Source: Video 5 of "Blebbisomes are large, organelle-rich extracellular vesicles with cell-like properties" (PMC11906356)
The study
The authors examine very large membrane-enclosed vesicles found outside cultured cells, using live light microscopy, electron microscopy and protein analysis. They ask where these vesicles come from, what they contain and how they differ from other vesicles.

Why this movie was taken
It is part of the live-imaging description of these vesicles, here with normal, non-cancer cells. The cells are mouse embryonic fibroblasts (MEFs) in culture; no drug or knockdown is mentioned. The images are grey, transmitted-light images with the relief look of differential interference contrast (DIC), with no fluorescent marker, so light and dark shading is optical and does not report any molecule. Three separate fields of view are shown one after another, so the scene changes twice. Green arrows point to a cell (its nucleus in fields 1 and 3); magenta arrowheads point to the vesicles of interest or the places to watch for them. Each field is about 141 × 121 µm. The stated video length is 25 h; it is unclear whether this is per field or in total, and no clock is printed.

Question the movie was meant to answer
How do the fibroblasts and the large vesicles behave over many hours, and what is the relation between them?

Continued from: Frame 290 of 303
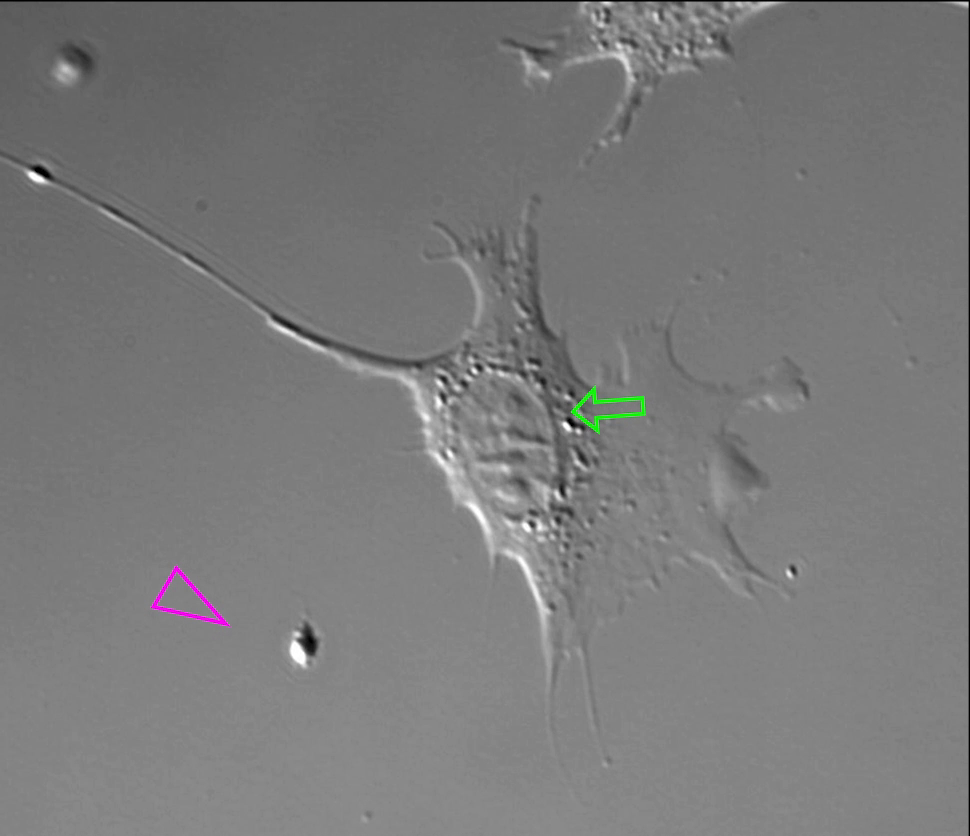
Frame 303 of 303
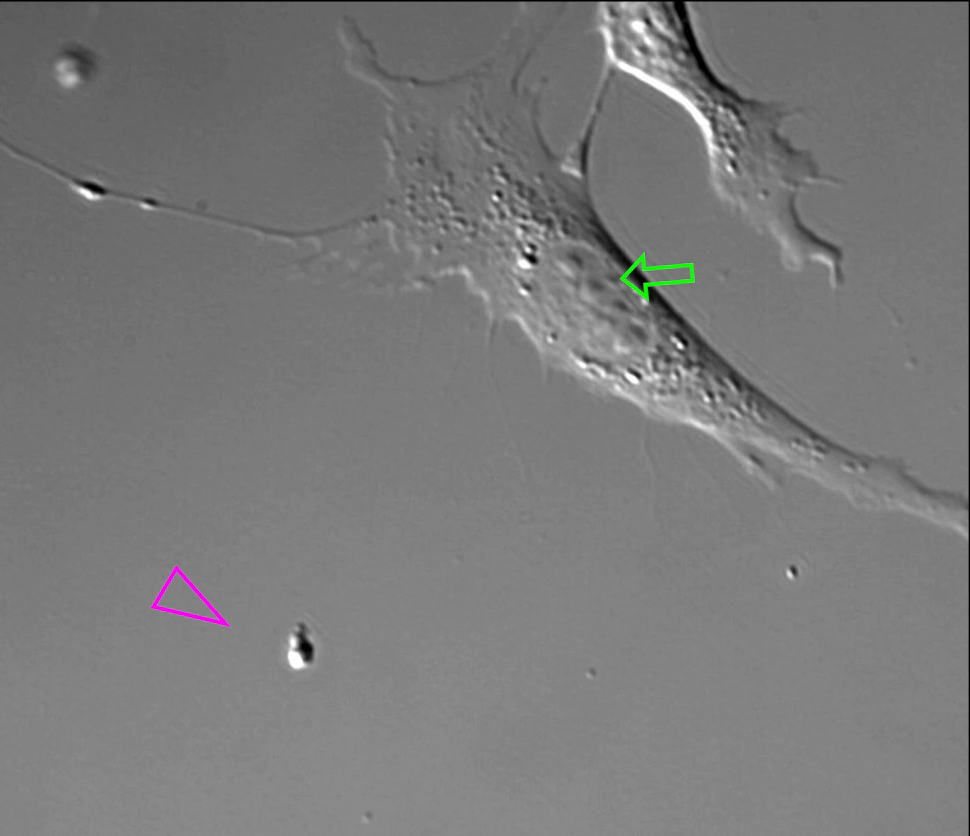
The fibroblast leaves the vesicle behind again without taking it up. Its nucleus moves about 25 µm away and the gap widens from roughly 33 to 54 µm, while the vesicle stays within about 1 µm, lengthens briefly and compacts again. It remains deformable but is not crawling.

The cell stretches between two fronts: a lamella opens early toward its neighbour, and the opposite sheet narrows, then extends out of view. The nuclear folds smooth out as this happens, probably because spreading tension pulls the envelope taut. The trailing legs withdraw to thin retraction fibres, leaving only a speck of about 1 µm, so not every retraction makes a large vesicle. The long process slims and beads, its swelling sliding about 8 µm cellward but still attached.

The neighbour's process touches the cell and is stretched into a taut bridge as the neighbour extends elsewhere, possibly contact inhibition of locomotion.

In field three, then, a retracting tail produced the vesicle, and it outlasted a renewed encounter; whether that fibroblast was its parent stays unresolved.

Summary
Fibroblasts crawl by extending lamellae, probably through actin assembly, while adhesions resist at the rear and actomyosin pulls the body forward. When a stretched tail keeps its grip, membrane and cytoplasm can gather into a swelling and be left behind. No clock is printed and the 25 h is ambiguous, so I give frames; if 25 h is the total, one frame is about 5 min.

In field 1 (frames 1–81), the fibroblast crossed a vesicle of about 6 µm, left it, touched it again and drew out a tether that was later lost. Its withdrawing processes left two small bodies (frames 15–40), the second on the thread of its old rear tail; they later became one compact body.

In field 2 (82–172), the fibroblast left, while a lobed vesicle of unknown origin changed shape and moved, shifting about 12–13 µm in frames 132–170 with no cell in contact.

In field 3 (173–303), a retracting tail left a 7–8 µm vesicle by frame 214, and a neighbour's tail left a larger spindle (196–214). The vesicle travelled about 20 µm back along its fibre, and a fibroblast later met it and left it outside.

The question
The movie answers partly. It clearly shows that a migrating fibroblast can leave a large vesicle from a retracting tail (frames 176–214), with a second case at the edge of view (196–214) and smaller examples in field 1 (15–40). It also shows that these bodies persist, deform and sometimes move after separation (94–172, 214–252), and that cells can touch them repeatedly without lasting uptake (15–81, 252–290). Vesicle production is not automatic, because several retractions left no obvious large body (82–132, 290–303).

Size separates the larger bodies from migrasomes, 0.5–3 µm in other work (PMC7617726), but not clearly the two small ones. The original vesicles in fields 1 and 2 were already present, so their origin stays unknown. The membrane break is not resolved, and a lamella lay over the cell-side thread just before the field 3 link was lost. Contents cannot be read from DIC, and three fields cannot give a frequency.

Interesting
First, detached vesicles may move themselves. The field 2 body stretched to about 21 µm and shortened with no cell in contact (132–172), and the field 3 vesicle reversed along its fibre (214–252). This could mean retained actomyosin and ATP; I am moderately confident for field 2 and less for field 3, where fibre recoil may contribute. Imaging F-actin and myosin, then inhibiting myosin or actin assembly after detachment, would test it.

Second, tail swellings have different fates: some slid, redistributed or stayed attached (173–176, 252–303), while others became separate bodies. Local adhesion against traction may decide. The varied fates are clear, but the cause is a guess. Patterned adhesion, membrane-tension probes and laser cutting of tails could test it.

Third, neighbouring bodies may merge. Two shed bodies became one rod, then one compact body (52–81). Tight joining is likely, but fusion is uncertain. Differently labelled membranes and cytoplasm, followed by electron microscopy, would distinguish fusion from apposition.

